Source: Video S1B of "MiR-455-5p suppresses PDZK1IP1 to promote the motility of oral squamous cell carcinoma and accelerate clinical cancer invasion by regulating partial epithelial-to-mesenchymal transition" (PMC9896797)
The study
The authors work with human oral squamous cell carcinoma cell lines and patient tumour data, and test what the microRNA miR-455-5p and the gene PDZK1IP1 (protein MAP17) do in cancer cell movement.

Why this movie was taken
It is one of a set of time-lapse films comparing how cells move in a collagen-coated "2.5D" culture. This one should show HSC-3 cells transfected with a plasmid that makes them overexpress miR-455-5p; its partner film shows HSC-3 cells with a control vector. The identification rests on file order and cell appearance, as nothing in the frames names the cells or treatment; a film of SAS cells with control vector is the main alternative. One panel, greyscale transmitted light; no fluorescent marker is described or visible. The printed clock runs from about 44 s to 16 h 56 min. The frame interval is not stated. Scale bar 200 µm.

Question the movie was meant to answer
How do these cells move over about 17 h, and how do they behave relative to their neighbours?

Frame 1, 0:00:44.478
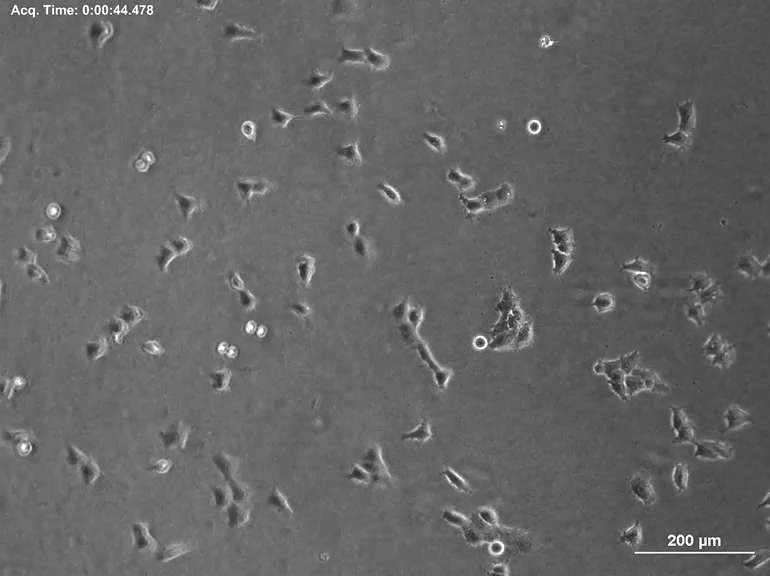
These are probably HSC-3 cells, a human oral squamous carcinoma line, made to overexpress miR-455-5p, although the treatment cannot be read from the frame. Carcinoma cells of this kind generally grip collagen through integrins, push out an actin-driven leading edge and pull the rear along with actomyosin. Cadherin junctions can hold neighbours together, so the balance between adhesion and traction decides whether cells travel alone or as a group. MicroRNAs shift such balances by repressing sets of transcripts. The film tests how far these cells move over 17 h and whether they stay with, join or leave their neighbours.

At the start, the culture is sparse and mixed. Many cells have already attached and spread, with angular or spindle bodies and pointed corners where they probably anchor to the matrix. Others sit in pairs, in a short chain, or in compact islands of several cells whose bright boundaries mark close contact but do not prove mature junctions. A few cells are round and highly refractile, some in doublets; they could be dividing, newly divided, poorly attached or dying. Ample open matrix surrounds all of them, so crowding should not yet limit migration. Elongated shapes suggest polarity, but speed and direction need later frames.

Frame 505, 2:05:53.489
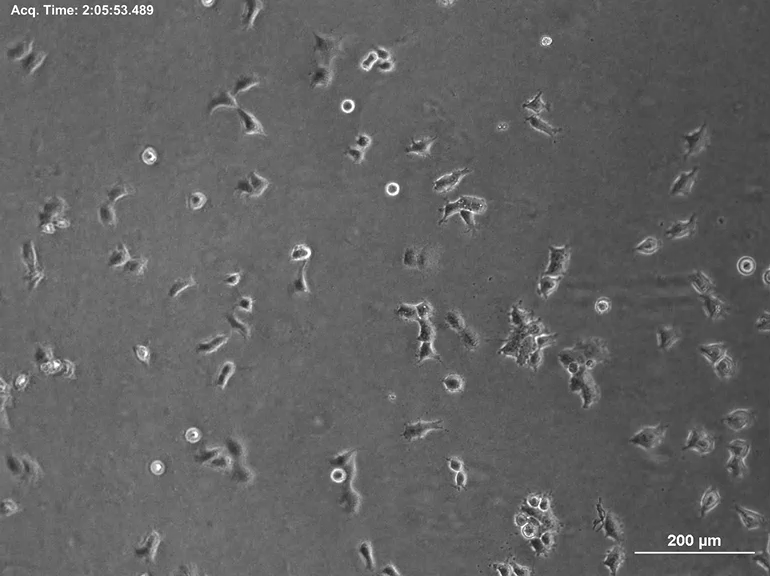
The cells are crawling, remodelling their contacts and dividing at once. Single cells and pairs repeatedly change shape and heading, probably as new actin protrusions compete to set the front, and some shift by tens of micrometres. The larger islands travel less but rearrange inside: one turns from a broad patch into an elongated group while keeping its members, so its contacts yield without failing.

Other contacts do release. The chain shortens as its end cell lets go, still flattened, by 0:55 and only afterwards draws in to a compact shape; the touching pair at the sparse edge of the field also comes apart. Rounding therefore did not cut the chain; traction exceeding adhesion would fit, though neither is measured.

Several rounded cells can now be identified as mitotic: a round cell near 1:00 becomes a doublet by 1:20, then two spreading daughters. In the lowest island, a cluster of rounded cells appears by 1:45, probably from near-coincident divisions. Division therefore adds pairs without any migration toward a neighbour. The movie alone cannot tie this behaviour to miR-455-5p.

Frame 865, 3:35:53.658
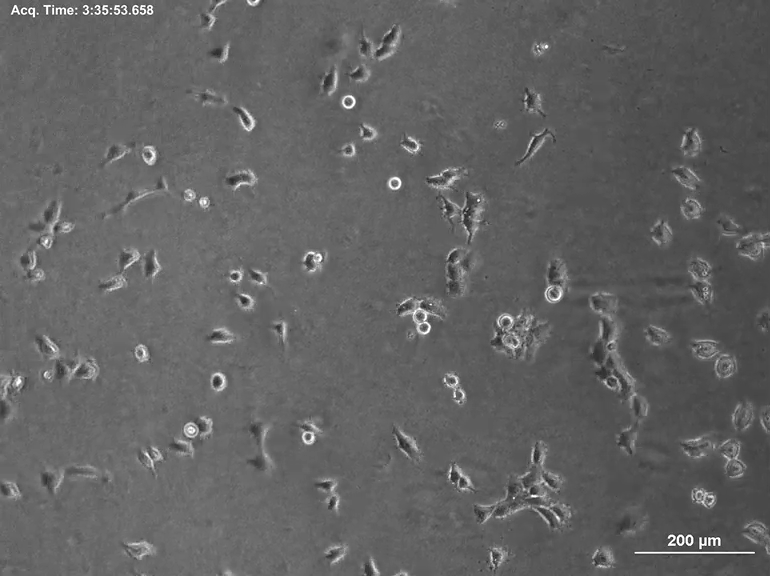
The cells are now lengthening their groups into strands and taking in neighbours. The broad island at the sparse side narrows into a strand as its end cells probably pull outward on the collagen while cell-cell contacts carry the tension. Its upper tip reaches a single cell that has barely moved. At the lower end, a cell rounds by 2:20, elongates in anaphase near 2:50 and splits by 3:05; its daughters then crawl over, one reaching the strand by 3:35. So division and migration can feed a group together.

The lowest island's rounded cells mostly respread as elongated arms around a joined core, which supports the earlier reading of clustered divisions. The neighbouring island stays compact, so elongation is not uniform. Elsewhere cohesion is weaker: the three-cell chain breaks up into separate crawling cells.

Two isolated round cells neither spread nor divide for 90 minutes. They could be held in a slow mitosis, poorly attached or dying, and their shape alone does not decide between these.

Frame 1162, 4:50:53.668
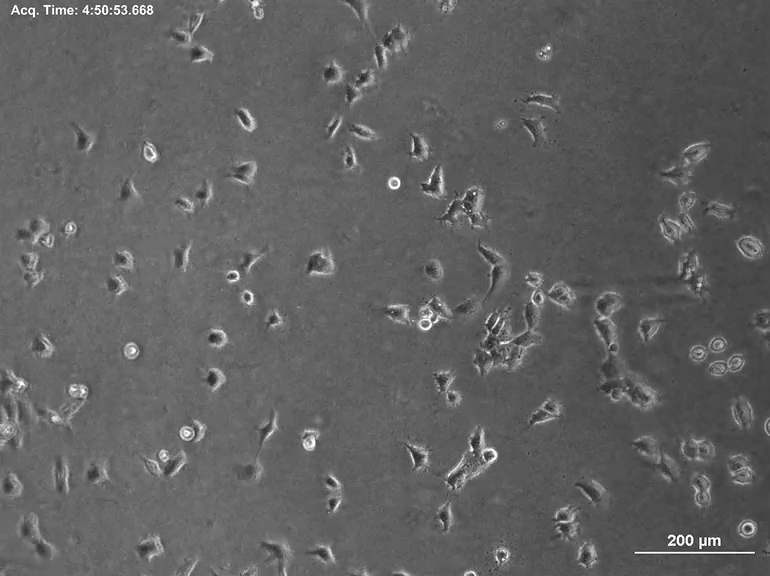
Release now outpaces joining in several groups, so contacts look reversible. The lowest island sheds cells in pairs from its arms by 4:00 and shrinks to a short group; a cell at its edge rounds by 4:25, probably for mitosis. The strand's two lower cells also break away by 4:00 and crawl off, while its remaining lower cells bunch up, perhaps recoiling as the outward pull is lost. Without force or junction markers, weakened adhesion and stronger traction look alike.

Joining continues elsewhere. The formerly compact island loosens, and a rounded cell just above it divides by 4:35. An island cell then stretches toward the daughters and appears to touch one by 4:50.

Beside the strand, two neighbouring cells round together and cleave by 4:25, giving four daughters; they may be sisters sharing cell-cycle timing.

Of the two persistently round isolated cells, one divides near 4:10, nearly three hours after it rounded, and its daughters spread, so it was in slow mitosis. The other stays round.

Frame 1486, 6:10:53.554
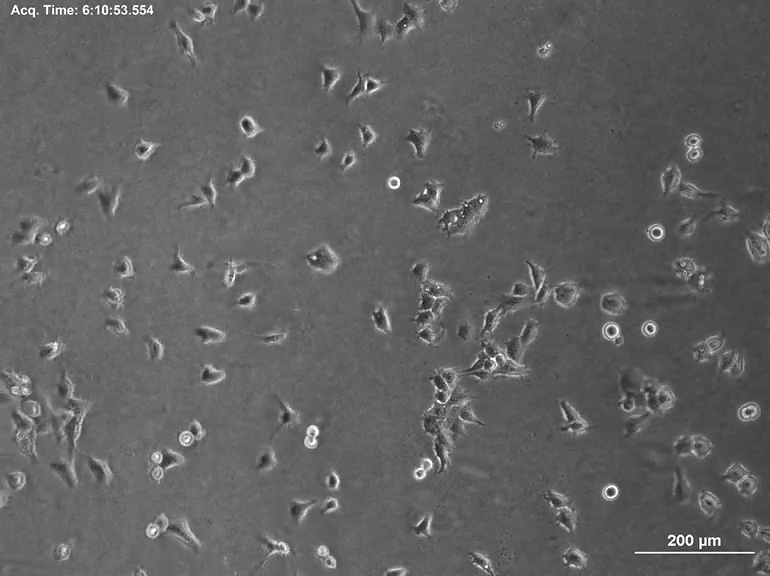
Joining now outpaces release, reversing the last interval. The shrunken lowest island spreads upward while the nearby touching pair elongates, and by 5:30 the three units form a column reaching the formerly compact island. That island opens into a scaffold of arms around a core. Its stretched cell keeps contact with the daughters above until about 5:30, then loses them by 5:40, while another arm links to two elongated cells nearby. Contact probably forms where protrusions meet and survives only while adhesion withstands traction. Not every encounter lasts: a single cell touches the small cluster to the left of the column, then crawls away by 5:55.

The strand keeps fragmenting. One upper cell rounds by 5:30, leaving its partner alone, and the lower cells stay bunched.

Division continues alongside. A spindle cell beside the lowest island rounds by 5:30 and cleaves by 6:10, a typical mitotic duration. A neighbour of the strand, round since 5:00, has not cleaved, so its fate is open.

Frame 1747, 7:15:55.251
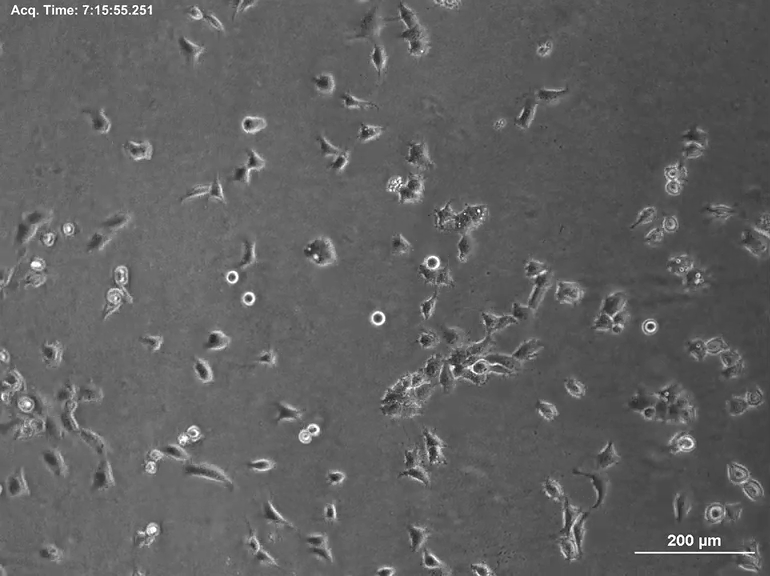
The largest group is now fusing and tearing at once, so its cells share tension without being locked together. The column and the scaffold above it swing into one oblique band by 6:30, with stretched cells bridging the joint. The band's lower end then bunches up while the column's tail stays behind, and a gap separates them by 7:15. Traction there probably exceeded adhesion. The small cluster above fares worse: it thins into a single-file chain by 6:30–6:40, then breaks into separate cells, one of which has rounded by 7:15.

Division still feeds groups. A round cell to the right of the band cleaves by 6:20–6:30, and its daughters respread against a flattened neighbour, making a cluster largely without migration. A spindle cell left of the cluster rounds by 6:50, probably for mitosis, but has not cleaved.

Another long-rounded cell turns knobbly between 7:05 and 7:15. Blebbing would suggest apoptosis, though blebs also occur at cytokinesis.

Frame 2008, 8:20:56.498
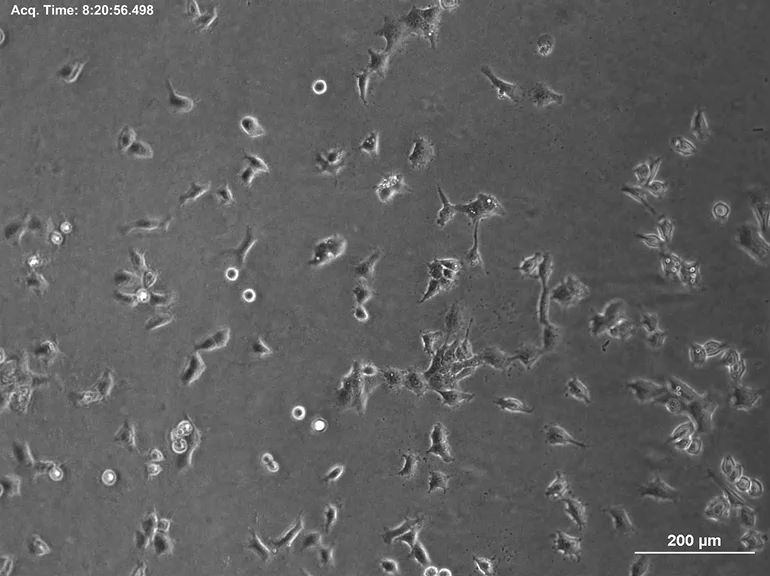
The largest group is now stretching into a chain, and its contacts are both failing and re-forming. The band's link to the elongated cell above it thins, then opens by 7:35; by 7:45 an intervening cell has bridged the gap. The band's middle then gathers into a fan-shaped core, with single-file arms on both sides. Opposed crawling at the ends and contraction in the core would produce this, though force is not measured. The stranded tail has dispersed into separate cells. In the group above, a cell crawls away still tethered by a thin process, so adhesion can outlast close contact.

The rounded cell of the broken small cluster was in mitosis: it elongates at 7:45 and cleaves by 7:55, and its daughters respread against neighbours, rebuilding a compact cluster. An isolated cell divides by 7:25, and a migrating single cell later lines up with its daughters.

The knobbly cell has neither split nor recovered after an hour, which favours death over cytokinesis.

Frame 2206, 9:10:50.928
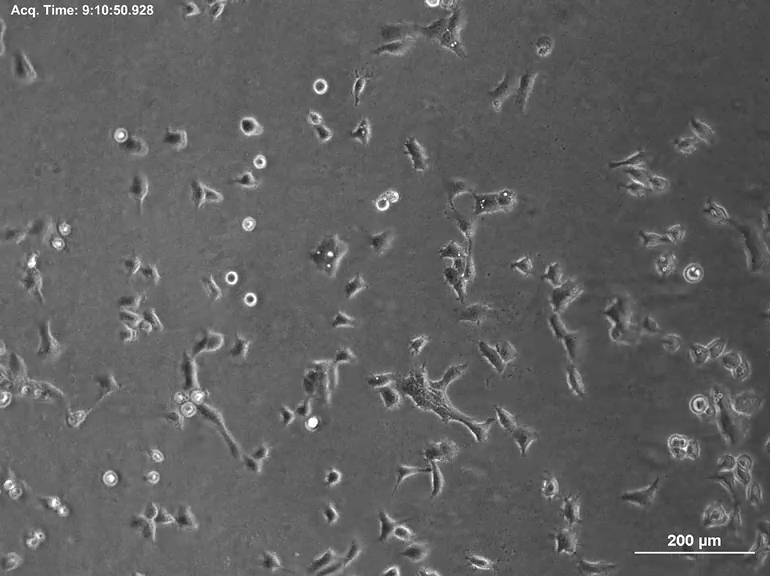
The largest group is losing its chain form while another strand assembles, so collective shape keeps passing between cells. The band releases its left-hand cluster by 8:35 and its right arm around 9:00. The freed core draws out a new arm with a smooth concave edge, as expected when tension runs between anchored tips. Released cells to the right stay partly linked as a chain.

Left of the band, a bent pair meets three rounded cells whose elongated neighbour stretches toward two others, making a strand about 230 µm long by 9:10. Rounded cells can therefore sit within a strand without breaking it. Above the band, the thin tether becomes a bridge into the compact island.

Division still supplies neighbours: a rounded cell cleaves by 8:35, and its daughters respread beside the released cluster. A long-tailed cell retracts and rounds between 8:45 and 8:55, probably entering mitosis, but has not cleaved. Two nearby round cells remain unchanged, suggesting arrest, poor attachment or death.

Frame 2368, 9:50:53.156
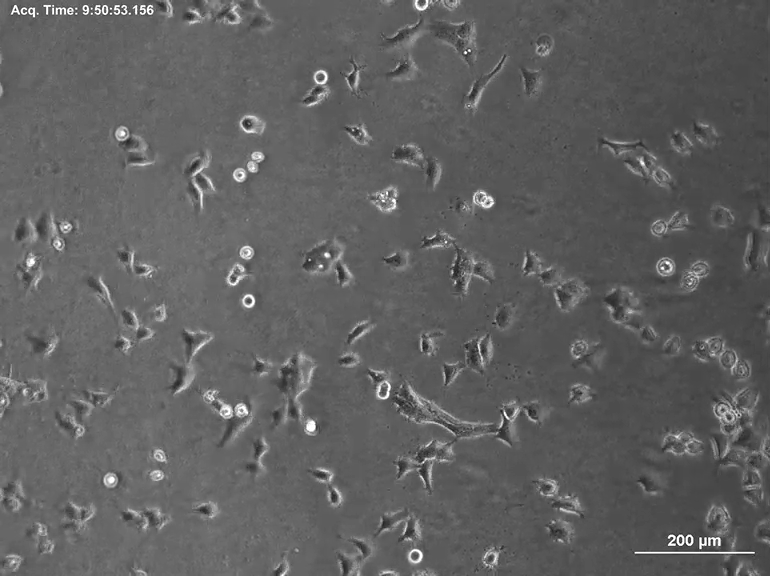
The cells are giving up several long linkages while drawing out a new one. The strand left of the band comes apart by about 9:30: its lower elongated cell shortens and loses the pair beyond it, while the bent pair above separates from the rounded cells. The bridge above the band opens by 9:25, and the chain to its right disperses. The band itself sheds its upper arms but draws its core out to the lower right, ending as a slender, smooth-edged cable about 200 µm long, probably under axial tension.

Mitosis coincides with some of these changes. A spread cell at the band's left end rounds by 9:15, stays in contact until about 9:40, then elongates as a gap opens. A rounded cell from the broken bridge cleaves by 9:50, and another on the right by 9:40.

A persistently round cell at upper left also becomes a doublet, so prolonged rounding should not be equated with death. Nearer the centre, the knobbly cell's remains cling to a neighbour that has itself rounded. The two together become many-lobed by 9:20; the neighbour may be dividing, though blebbing would also fit.

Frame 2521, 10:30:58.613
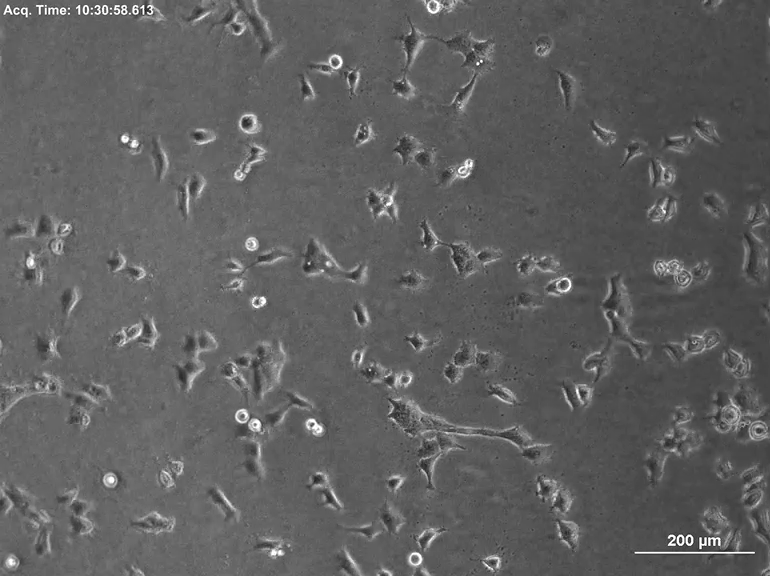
The cells are keeping some tensioned links while exchanging others. The cable from the main group's core persists for 40 minutes and lengthens outward, its far end shifting onto a spread cell beyond, probably because that end keeps pulling while contacts transmit the load. To its right, a broad cluster narrows into a forked strand by 10:30. At the top, an island becomes joined by thin processes into an open arc. Meanwhile the upper-right chain disperses into single cells and pairs, so cohesion remains local.

The rounded cell beside the cable's core cleaves by about 10:00, and its daughters settle against a neighbouring spread cell rather than rejoining the core. The many-lobed body near the centre flattens and grows pointed arms by 10:30, with small bright bodies still lying on it. The rounded neighbour therefore survives and respreads, perhaps after dividing, while the bright bodies are probably remains of the knobbly cell that it carries. At upper left, a long-rounded cell becomes two small bright bodies; division or fragmentation would both fit.

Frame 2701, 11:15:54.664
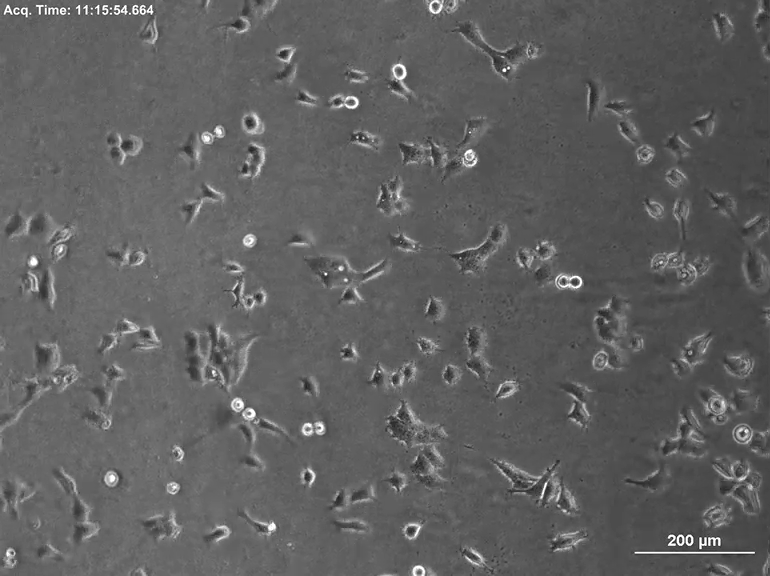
The cells' largest strands are now failing under sustained stretch and collapsing into compact groups. The main group's cable lasts over an hour, but its connecting segment thins to a thread by 11:05 and parts by 11:15. Its core stays rounded up, as expected if contraction is no longer opposed, while the far cells fan out against neighbours. The forked strand to the right also shortens and sheds its arms.

Rounding accompanies one break: the top arc's left cell rounds by 10:45 as its link opens, probably entering mitosis. The arc's lower cell then elongates, detaches and crawls to the small group below by 11:15, directly showing exchange between groups. Left of the cable, two neighbouring clusters merge by about 10:50.

The two small bright bodies at upper left spread by 10:45 into a three-cell cluster, which favours division over fragmentation, though a neighbour may have joined. A nearby cell rounds by 10:45 and cleaves by 11:15; another, to the right, cleaves by 10:50, but its daughters remain round.

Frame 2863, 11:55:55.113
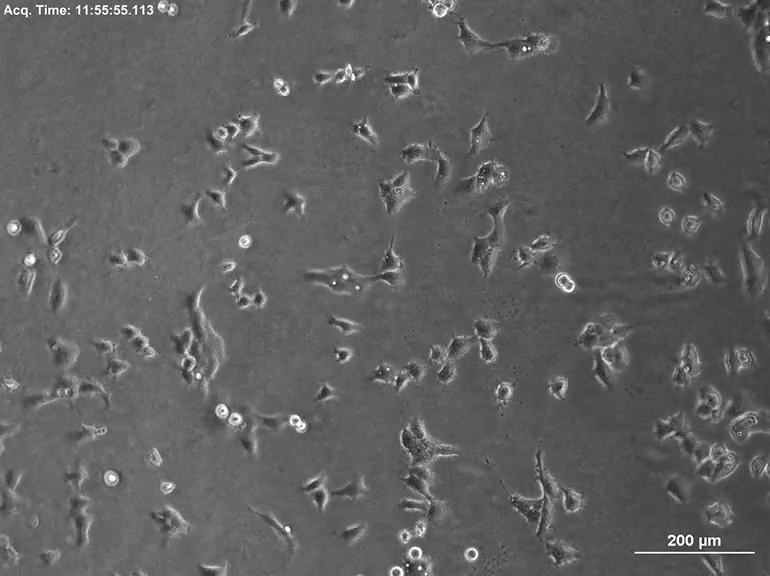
The cells are drawing compact groups out again, so last interval's collapse was a phase in a cycle of contraction and re-extension. The main group's core sprouts pointed arms by 11:40 and becomes a column with the cells below it. The far cells that had fanned out reorganise into a branched strand with one long upright arm. Left of the core, a broad island narrows and sends a long process upward.

Joining is piecemeal. In the upper centre, a spread group's arm touches a lone cell by 11:25 and shortens as that cell draws in, consistent with contraction across the new contact, though the cell may have crawled. Meanwhile the group loses its lower cell. Several separate central cells gather into a loose row about 200 µm long.

At the top, a round cell cleaves by 11:20 and its daughters respread beside a neighbour. A nearby round cell becomes many-lobed by 11:20 and remains so; death is possible, but its fate is open. The doublet that cleaved by 10:50 still has not spread, so re-adhesion after division varies.

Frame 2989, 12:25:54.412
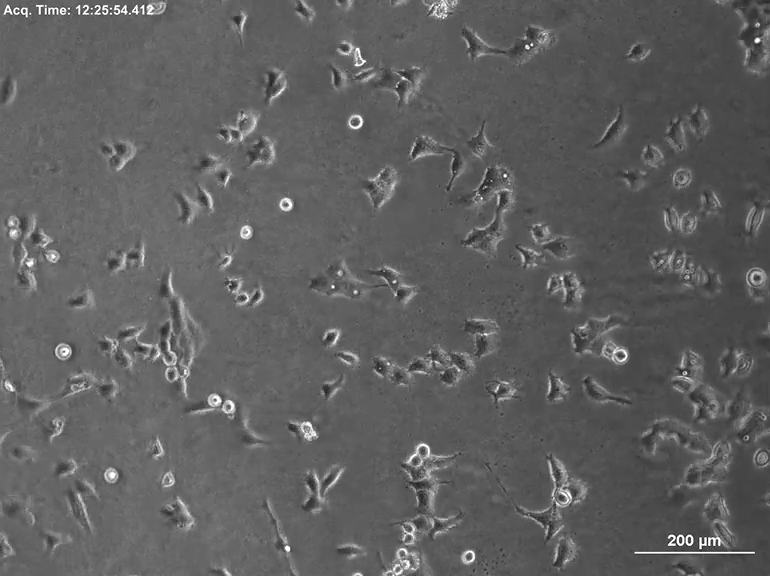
The cells are again joining some groups while releasing members from others, and several dividing cells stay in contact. In the upper centre, the spread group becomes continuous with the elongated cell below it by 12:05, probably as their leading edges meet and adhere. The loose central row closes its gaps into an almost continuous arc. To its right, a broad cluster loses its lower cell, which stretches out by 12:10 and then crawls away alone.

In the upright island left of the centre, a rounded cell becomes two by 12:10, and both remain against their elongated neighbours, so this group keeps its daughters. The main group's core narrows and carries two round cells by 12:15; one division or two separate roundings would fit.

The doublet that cleaved by 10:50 finally flattens between 12:10 and 12:25, so its daughters were viable but slow to re-adhere. By contrast, the many-lobed top cell has not recovered after an hour, making death more likely. Another doublet, below centre, begins blebbing by 12:10; its fate is open.

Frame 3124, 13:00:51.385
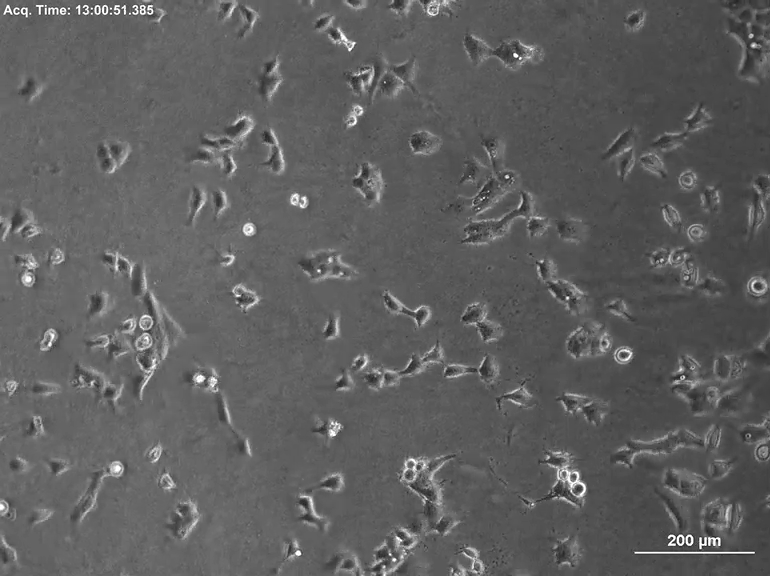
The cells are passing through a burst of divisions while their groups trade stretched for compact shapes. Several isolated rounded cells cleave: one below centre by 12:35, one near the top by 12:50, and one in the upper left and one at the far left by 12:55. The first pair is already flattening. In the lower-right branched group, a spread member rounds up beside an already round one by 12:40. Three rounded bodies sit there by 12:55, probably because one of the two has cleaved, and all stay attached, so rounding and division both happen within this group.

The upright island left of centre holds two enlarged round cells by 12:50, probably mitotic, while its upper end meets a small neighbouring group. Rounding therefore does not break it. The central arc straightens into a thin, single-file chain about 240 µm long, leaving its upper pair behind.

Links fail elsewhere: the spread central group loses its right-hand neighbours by 12:50 and compacts, and the upper-centre group sheds an arm cell, which spreads alone. Retraction after release suggests those contacts carried tension. The doublet below centre still blebs, its fate open.

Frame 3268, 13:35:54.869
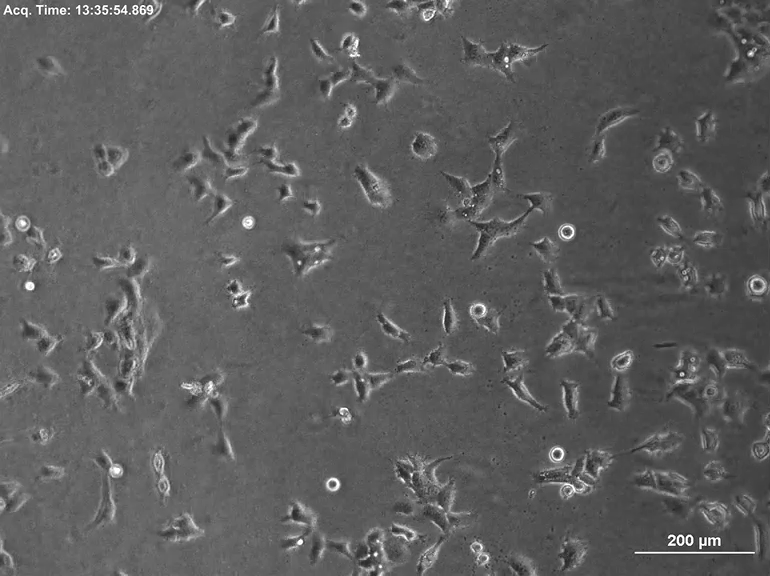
The cells are reshuffling links locally while completing and entering divisions. The central chain lets go of its right-hand end cell by about 13:25, and that cell then meets an elongated neighbour below. The chain's left end gathers into a branched cluster. Above it, a pair's bridge thins to a thread and parts by 13:15, probably because traction exceeds adhesion. Farther right, two clusters merge into a branched column, and the lower-right group links to the strand beside it.

The round cells on the main group's core flatten by 13:25, and the upright island's large pair gives way to elongated cells within it. Both fit mitotic exit with the daughters retained.

A new wave of rounding follows: four spread cells round up, two of them alone, one against its partner and one beside the lower-right group. None has cleaved, so mitosis is probable but unproven. The blebbing doublet shrinks without respreading, which leans toward death.

